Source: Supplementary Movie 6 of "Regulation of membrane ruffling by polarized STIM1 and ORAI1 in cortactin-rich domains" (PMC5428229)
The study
The authors ask whether calcium entry from outside the cell, through the plasma membrane channel ORAI1 and its activator STIM1 (a calcium sensor of the endoplasmic reticulum), has a role in movements of the cell edge and in cell migration. They use cultured cells, a channel inhibitor, gene knock-outs and re-expression of the missing protein.

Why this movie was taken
It is the ORAI1 knock-out condition, to be compared with wild-type cells and with knock-out cells given ORAI1 back. The cell is a human osteosarcoma U2OS cell in which ORAI1 was knocked out by CRISPR/Cas9. It transiently expresses GFP-cortactin (single channel, shown in grey; brighter means more GFP signal). Cortactin regulates the actin cytoskeleton and is used here as a marker of membrane ruffling areas. Wide-field epifluorescence, one panel, 37 °C, medium with 10% serum, one image every 3 s for about 10 min. No clock or scale bar is visible in the frames supplied.

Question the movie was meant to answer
How do the cell edge and the cortactin signal there behave over time in a cell without ORAI1?

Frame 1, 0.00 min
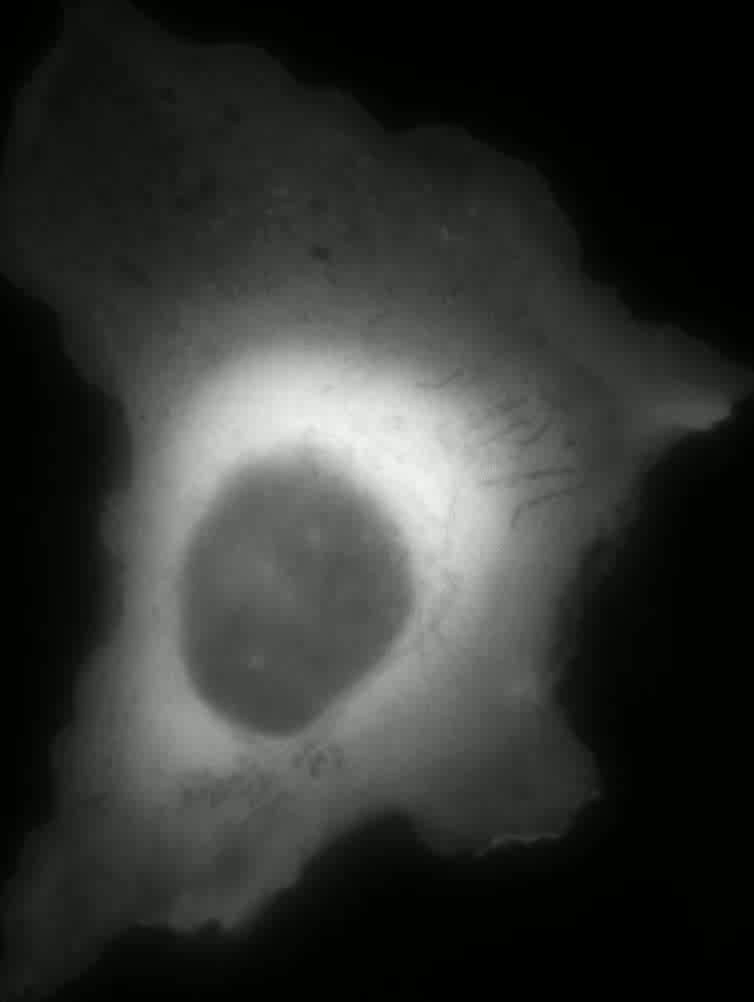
This is a spread U2OS osteosarcoma cell lacking ORAI1, and the question is how its edge moves without that route for calcium entry. Normally, when the endoplasmic reticulum loses calcium, STIM1 senses the drop and opens ORAI1 in the plasma membrane. At the edge, Rac signalling drives Arp2/3 to build branched actin that pushes the membrane forward or lifts it into ruffles; cortactin binds Arp2/3 and filaments and stabilises the branches, so GFP-cortactin gathered at the margin marks active ruffling. The experiment probes whether ORAI1 supports that recruitment.

At the start, most cortactin is in the cytoplasmic pool. It is brightest around the nucleus, largely because the cell is thickest there and wide-field imaging sums through depth, while the nucleus holds much less. Thin threads that exclude the GFP beside the nucleus are probably mitochondria. The broad, thin lamella has a smooth margin with almost no cortactin rim. The only sharp enrichment is a short, fine line on the rim of a small lobe across the nucleus from that lamella. Two other marginal zones are bright but diffuse, the tip of a pointed corner and a band along the margin between the small lobe and the cell's opposite, tapering end; a fold or thicker cytoplasm could explain both. The edge therefore looks mostly quiet, though one frame cannot show whether it moves.

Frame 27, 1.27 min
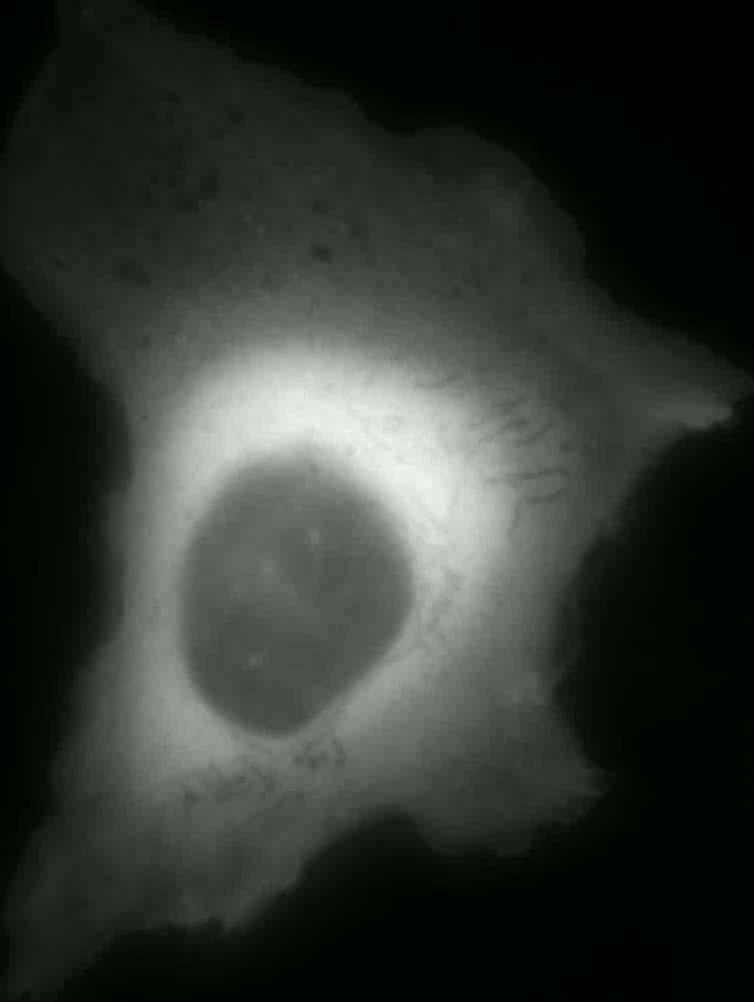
The one clear site of edge activity is switching off, and the edge gives ground as it does. The cortactin line on the rim of the small lobe thins and breaks up within about half a minute, and is essentially gone by 0.8 min. Over the first minute the lobe's lower margin draws in by about one-twentieth of the nuclear width, so cortactin is lost during a small withdrawal. Probably a little ruffle is folding back and settling while Arp2/3 branching there stops being renewed, releasing cortactin to the cytoplasm. From about 1.0 min the margin turns round: a thin sheet without a cortactin rim starts to push out from part of the retreated stretch.

No comparable cortactin rim replaces the lost one. The broad lamella changes its outline only slightly, smoothing small bulges and pushing out a shallow one on its side, without cortactin gathering there. The pointed corner keeps its bright tip in place, which favours a stable fold or thicker cytoplasm over repeated ruffling.

This edge can recruit cortactin without ORAI1, but so far does so briefly and locally. Whether that reflects ORAI1 loss needs the wild-type and rescued cells.

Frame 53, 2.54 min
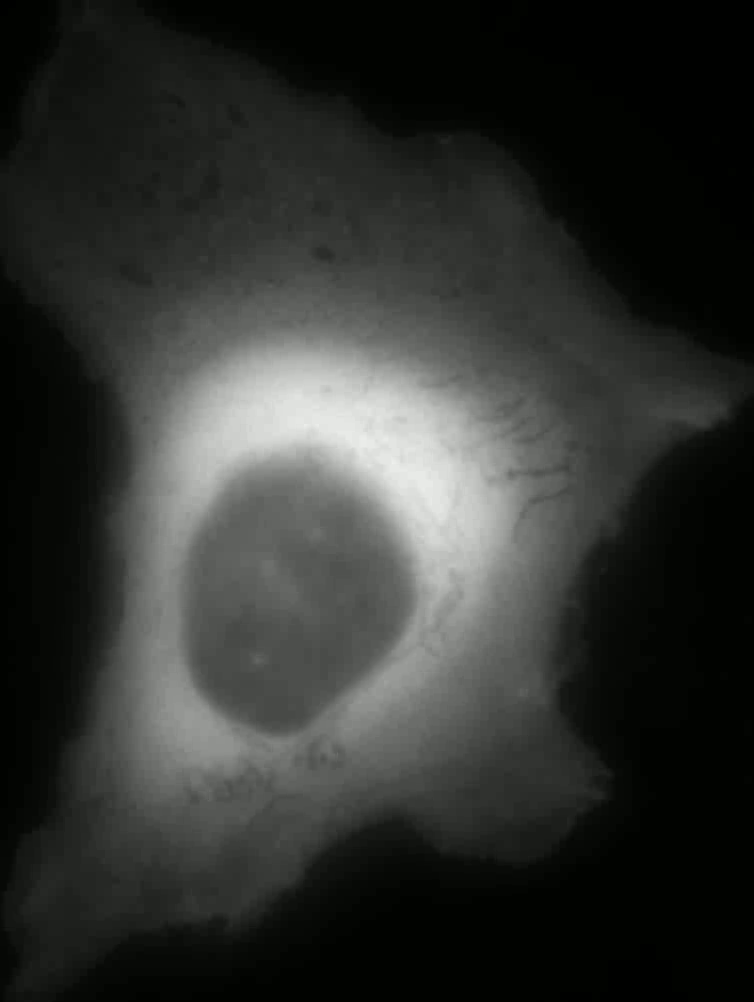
The cell keeps remodelling its edge slowly and locally, without building a sustained cortactin-rich ruffle. The small lobe that lost its cortactin line re-spreads: its ragged lower margin rounds out and moves outward by up to nearly a tenth of the nuclear width, with only small projections at its corner. Modest actin assembly there, or passive spreading, probably suffices without enough cortactin to stand out from the cytoplasmic pool.

The broad lamella instead gives up a little ground, and here cortactin does appear. Its outer flank draws inward into a shallow notch between about 1.9 and 2.4 min, and a faint, thin cortactin rim forms on the notch from about 2.2 min. The shallow bulge further along the lamella flattens, and a small cortactin speck appears just inside its margin from about 1.9 min. Local contraction or loss of adhesion probably lets the thin edge draw back, and the slack membrane could fold and gather branched actin.

At the pointed corner, the bright tip dims and becomes more diffuse, mostly after 1.5 min, while the corner stays extended. The diffuse band beside the small lobe fades too, by nearly a third, while the lamella's brightness hardly changes, so local thinning or cortactin loss is likelier than bleaching. The threads beside the nucleus shift and realign, consistent with mitochondria.

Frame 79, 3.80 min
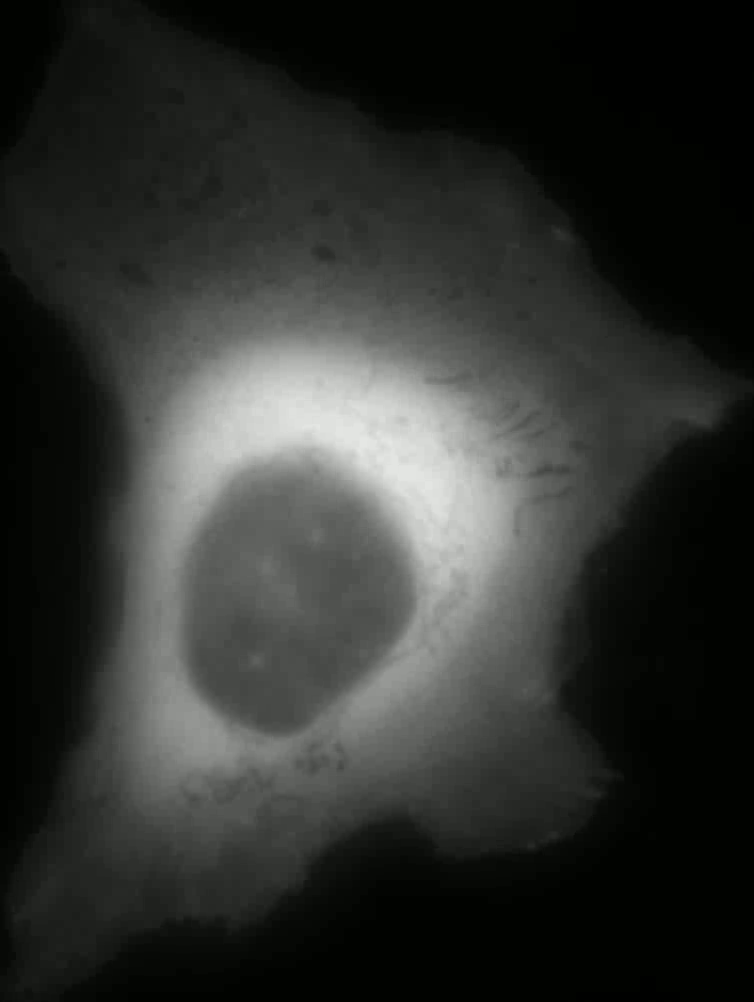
Without ORAI1, the cell can still build cortactin patches at its edge, but they are small and scattered. On the flank of the broad lamella, the faint rim on the notch brightens into a compact patch from about 2.9 min, is clearest near 3.3–3.7 min, and is still visible at 3.8 min. The margin there had already drawn in and creeps outward only a little after 3.3 min, so this is probably a brief burst of Arp2/3-branched actin or a tiny fold, rather than a wave of protrusion.

The small lobe pushes its rounded margin slightly outward until about 3.0 min, then draws most of that advance back. During this withdrawal, from about 3.5 min, a short, broken cortactin line returns to its lower rim, while fine spikes persist at its corner. Cortactin here therefore accompanies retraction, as expected if the thin edge lifts and folds into a small ruffle, though thickening of the withdrawing edge could also brighten it. The lobe's activity is thus intermittent rather than permanently switched off.

The speck on the lamella's flattened bulge fades by about 3.3 min. Elsewhere the margin stays mostly cortactin-poor, and the pointed corner keeps its diffuse tip.

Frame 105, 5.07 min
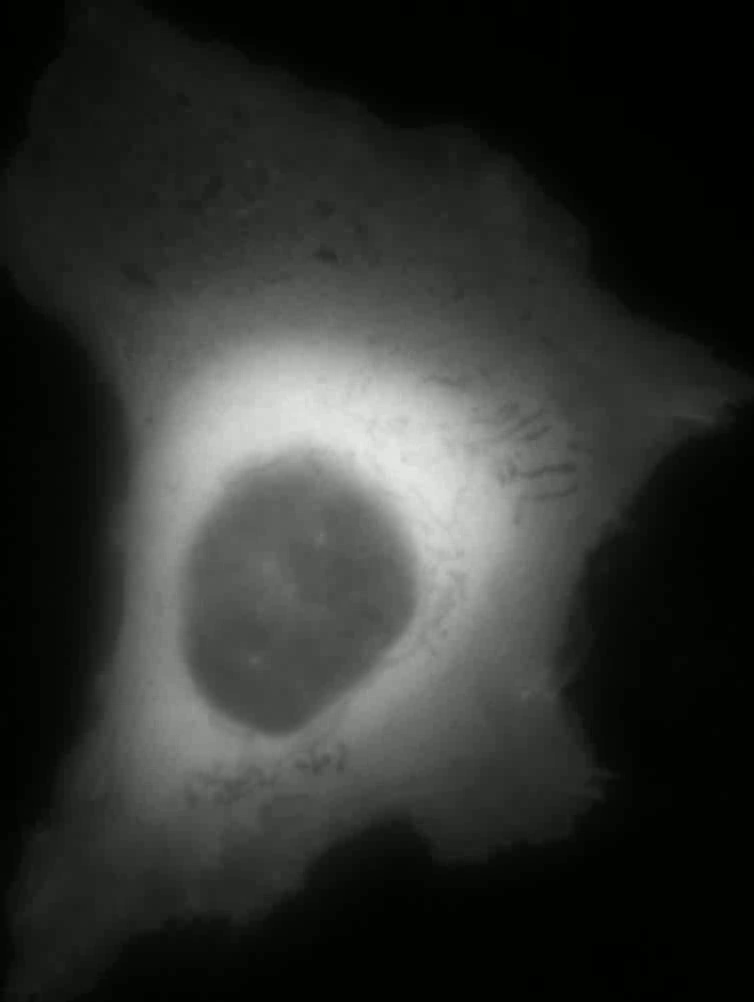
The lamella now does protrude, at the same flank where the small cortactin patch formed. The patch fades between about 3.8 and 4.1 min, and the margin there then swells into a shallow bulge, evident by about 4.6 min and kept at 5.07 min. Further along the lamella, the stretch that had flattened also pushes out between about 4.2 and 4.8 min. Neither advance has a bright cortactin rim, so each probably extends on modest actin assembly or is too thin to give much signal. The flank patch may have marked early Arp2/3 branching that preceded the advance, or a fold that had to settle before the edge re-spread; one such sequence cannot separate them.

The small lobe goes the other way. Its lower margin keeps drawing in until about 5.0 min, and the broken cortactin line stays on it until about 4.4 min before being lost by about 4.7 min; the margin then becomes ragged, with spikes persisting at the corner. A faint cortactin cluster remains at its neck, inside the margin. At the pointed corner, the diffuse signal narrows to a thin streak, more like a fold.

Edge activity remains brief and local.

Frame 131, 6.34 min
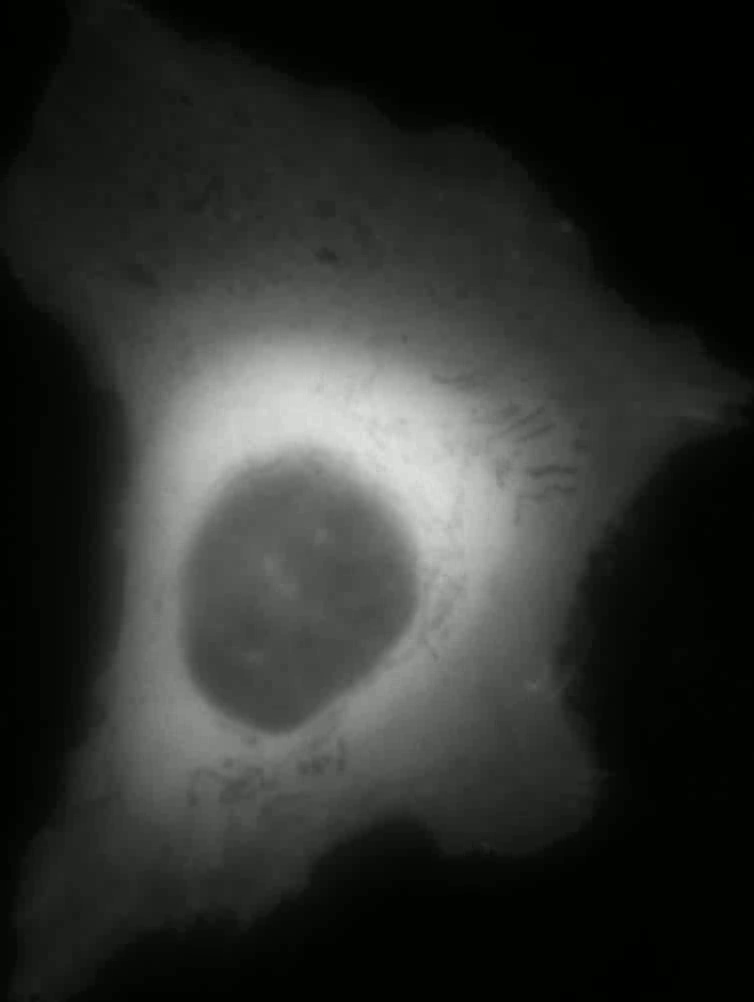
Without ORAI1, the edge still cycles through small advances and withdrawals, and the small lobe now does both at once. Most of its ragged lower margin fills out into a smooth curve and its corner spikes shorten, as if the thin membrane between them had advanced. One short stretch of the same rim draws in instead, and there a cortactin line reappears by about 5.2 min, stays until about 6.2 min, then shrinks to a faint speck. Cortactin therefore again marks the part of the lobe that is giving way, while its re-spreading neighbours carry none, which fits a small fold or short-lived branched actin in the withdrawing edge.

On the broad lamella, the new bulge does not last: its margin draws in by about half of what it gained, and a cortactin speck appears there around 6.1 min, perhaps where the edge lifts or thickens. At the pointed corner, the streak keeps fading slowly, and a thin sheet with little cortactin begins to spread past its tip.

The cluster at the lobe's neck persists, suggesting a more stable fold or actin structure. No broad ruffle develops.

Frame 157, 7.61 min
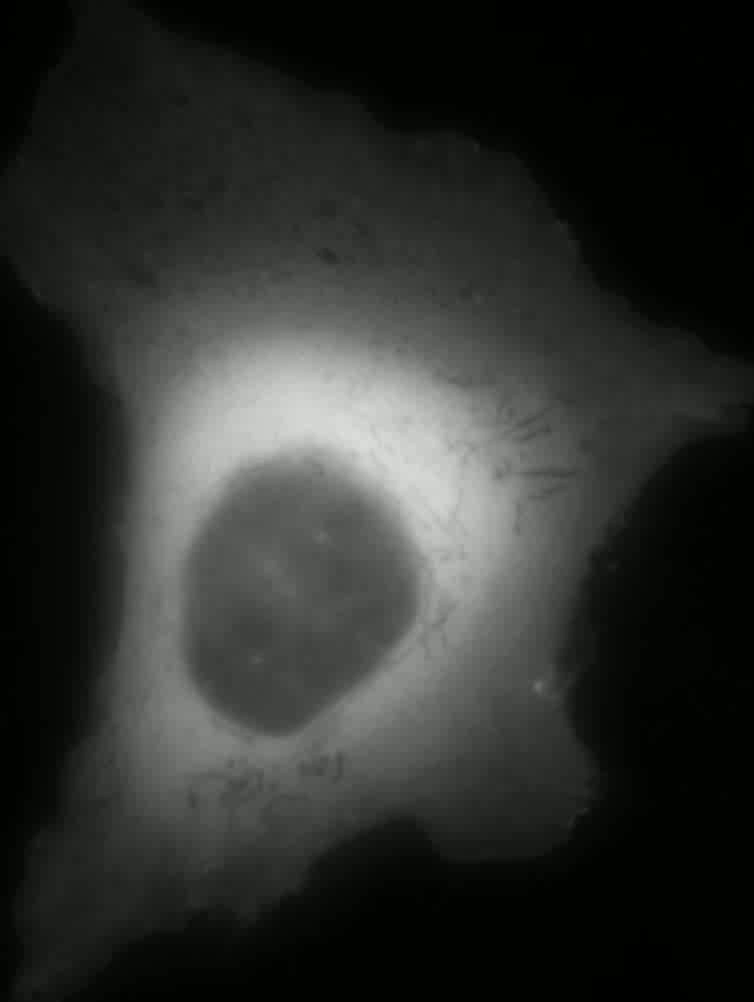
The cell now recruits cortactin at several places on the lamella at once, yet each stays short and brief. On the flank where a cortactin speck had appeared, the signal grows into a short, beaded line, clearest from about 6.5 to 7.2 min, then largely fades by 7.6 min. From about 6.9 min, small specks also appear along the bulge further up the lamella, and between about 6.5 and 7.5 min a fine line forms on the opposite, concave margin where the lamella meets the cell body. The flank margin draws in slowly throughout and the concave margin barely moves, so these are probably small ruffles or bursts of branched actin, dismantled within a minute or two. They do not join into a continuous rim, and the lamella's shoulder only becomes more angular.

The small lobe moves in two directions at once: its lower margin creeps outward, while its corner draws in from about 7 min, leaving a ragged side with fine cortactin specks. Protrusion and withdrawal are therefore controlled locally, perhaps through adhesion and contraction as well as actin assembly.

The neck cluster condenses into a brighter spot, fitting a persistent fold or actin structure. At the pointed corner, the thin sheet advances past the weak streak and stays out, without a cortactin rim.

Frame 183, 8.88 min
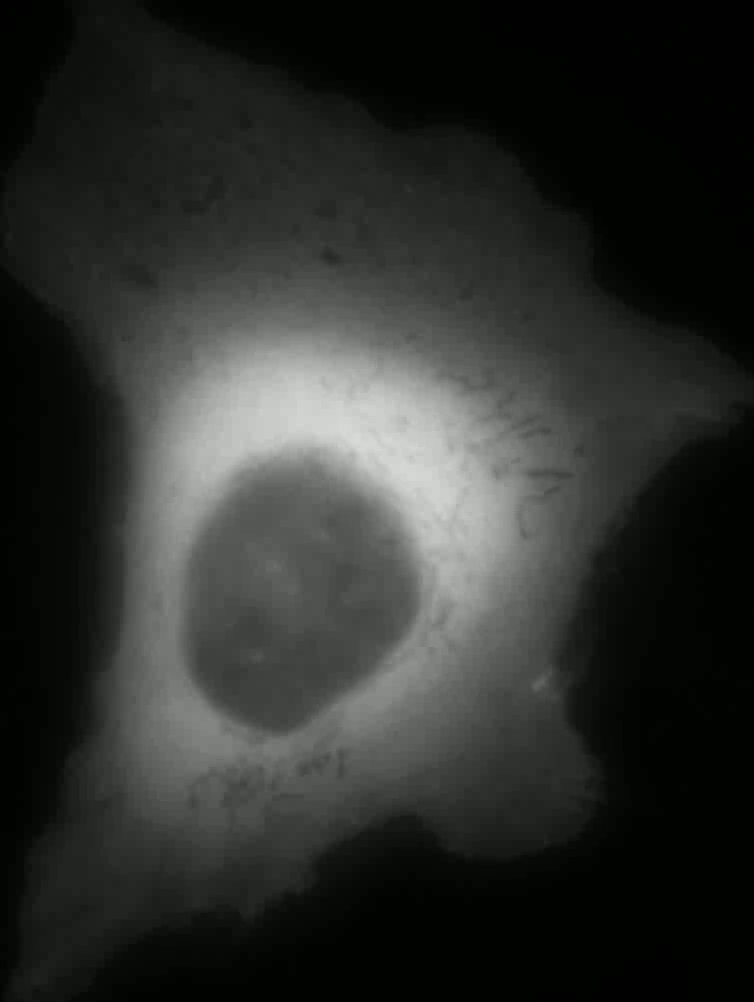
The lamella advances again at the stretch of flank that recruited cortactin around 7 min. After the last specks there fade at about 8.1 min, the margin swells into a shallow bulge, visible from about 8.4 min and still present at 8.88 min, without a bright rim. This is the second time on this lamella that a cortactin episode has preceded a small advance. A burst of Arp2/3 branching could prime the edge, but re-spreading after a fold settles would look the same.

The small lobe favours the second reading. Part of its lower margin draws in from about 8.1 min, and a cortactin speck appears on that stretch, clearest near 8.4–8.5 min and weak again by 8.8 min. Its corner, which had been drawing in, spreads out and becomes rounder without such a rim. Fine radial striations remain near that rim, perhaps actin bundles or small folds. At the neck, the compact cortactin spot stretches into a short streak by about 8.7 min, so the structure persists but is rearranging. At the pointed corner, the thin sheet draws back.

Without ORAI1, this cell still protrudes, but in short, local steps with no sustained cortactin-rich ruffle.

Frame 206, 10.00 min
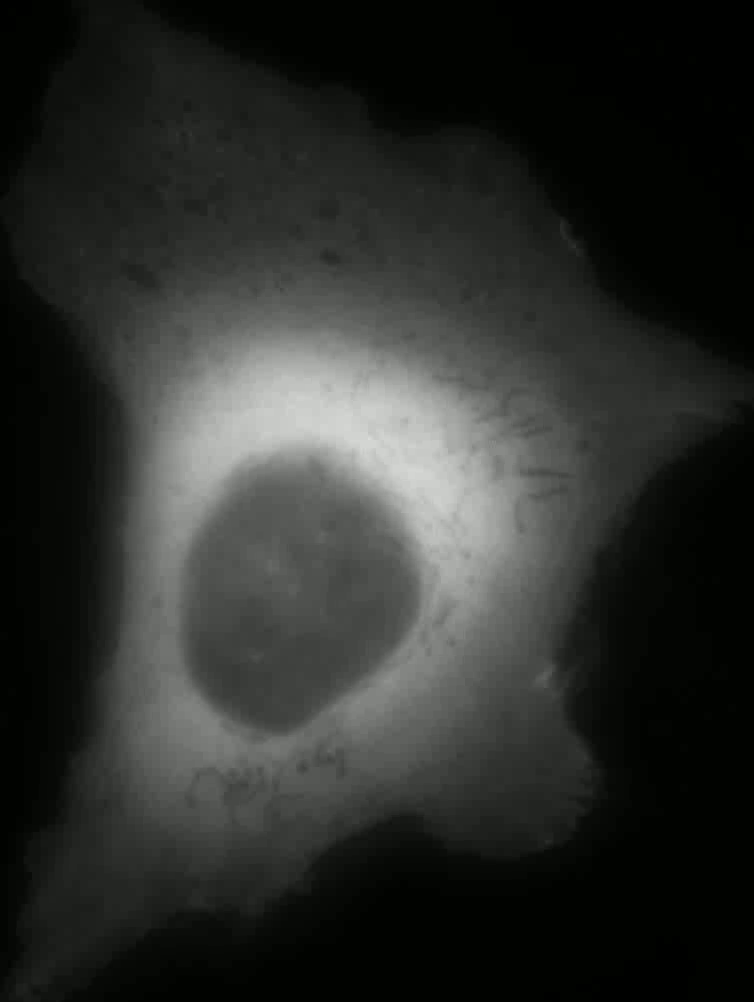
The lamella's newest bulge gives way, and cortactin returns as it does. Soon after 9.0 min the bulge on the flank draws in, losing nearly all of its advance by about 9.5 min. A cortactin speck appears there by about 9.2 min, becomes a short hooked line by 9.3 min, is brightest near 9.5 min as the strongest recruitment on this lamella, and persists, somewhat weaker, to the end. The line forms while the bulge collapses, so the simplest reading is that the edge lifts or folds as it withdraws, gathering branched actin, and re-spreads once the fold settles; recruitment that primes protrusion fits less well.

The small lobe keeps its overall extent. A short line forms on its lower rim around 9.2–9.6 min and shrinks to a speck, while a second streak appears on its side near the corner from about 9.3 min and fades by 9.9 min, as that side draws in slightly. Radial striations sharpen at the corner, probably actin bundles or small folds, and the neck cluster persists as a streak while weakening.

Over ten minutes, this ORAI1-deficient cell recruits cortactin repeatedly, but only in short patches and with little net advance. Whether ORAI1 loss causes that restraint needs the wild-type and rescued cells.

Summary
A cell edge moves by balancing actin assembly against contraction and adhesion. Arp2/3 builds branched actin, cortactin stabilises it, and patches of GFP-cortactin mark likely ruffling. In this ORAI1-deficient cell, most cortactin stays in the cytoplasmic pool, and the edge changes in small, local steps. A line on the small lobe's rim is lost by 0.8 min while the margin draws in slightly, and the lobe then re-spreads to about 3.0 min without a rim. Lines return there at 3.5–4.4, 5.2–6.2 and 9.2–9.6 min, and a speck at 8.2–8.7 min, mostly on stretches that are drawing in. On the broad lamella, the flank is notched by 2.4 min, a faint rim there grows into a patch at 2.9–3.8 min, and a shallow bulge follows by 4.6 min. The bulge draws in as cortactin returns around 6.1 min; a beaded line is clearest at 6.5–7.2 min, with separate short patches elsewhere on the lamella. A second bulge appears from 8.4 min, then collapses as a hooked line forms by 9.3 min. At 10 min, the overall shape and spread area are little changed. Short-lived branched actin or small membrane folds could explain these patches.

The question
The edge remains active but restrained: it advances and withdraws over short stretches, and cortactin gathers in small patches that usually last about one to two minutes and span less than a third of the nuclear length. No broad, sustained cortactin-rich ruffle forms. The frames at 0, 2.54, 5.07, 7.61 and 10 min show the mostly smooth, cortactin-poor margin; 2.2–3.8, 6.5–7.2 and 9.2–10 min show the lamellar episodes. In the companion movies, the wild-type and the rescued cell sweep roughly twice as much area per length of edge each half minute, and the rescued cell forms cortactin lines about as long as its nucleus. Other work on ORAI1-knock-out U2OS cells reports smaller, less persistent lamellipodia (PMC7171199). This agrees with weaker edge activity without ORAI1, but each movie shows a single cell of different shape and GFP level, so it does not prove the cause. Recruitment itself clearly can occur without ORAI1. Calcium was not measured, and wide-field brightness also depends on thickness.

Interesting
1. Cortactin appears mainly where the edge is drawing in or has just done so, on both the lamella and the lobe, while most advances carry no bright rim and follow after a patch fades. Folding and re-spreading could link these events. Confidence is moderate: several episodes agree, but they come from one cell, and a withdrawing edge may simply thicken. Test with kymographs, a membrane marker and TIRF or side-view imaging, with Arp2/3 inhibition.

2. A cortactin cluster inside the lobe's neck persists, condenses around 7.6 min, stretches into a streak by 8.7 min and weakens towards the end. It could be a stable fold, an adhesion-linked actin structure or an endocytic site. Its persistence is clear; its identity is not. Test with F-actin, paxillin, clathrin and TKS5 markers.

3. Two diffuse bright zones, the pointed corner and the band beside the small lobe, fade steadily to about 70% and 45% of their starting brightness, while the lamella loses only about 4%. Thick or folded regions may be flattening, or cortactin leaving them. The fading is clear and exceeds bleaching; the mechanism is a guess. Test with a cytoplasmic volume marker beside GFP-cortactin and an F-actin label.

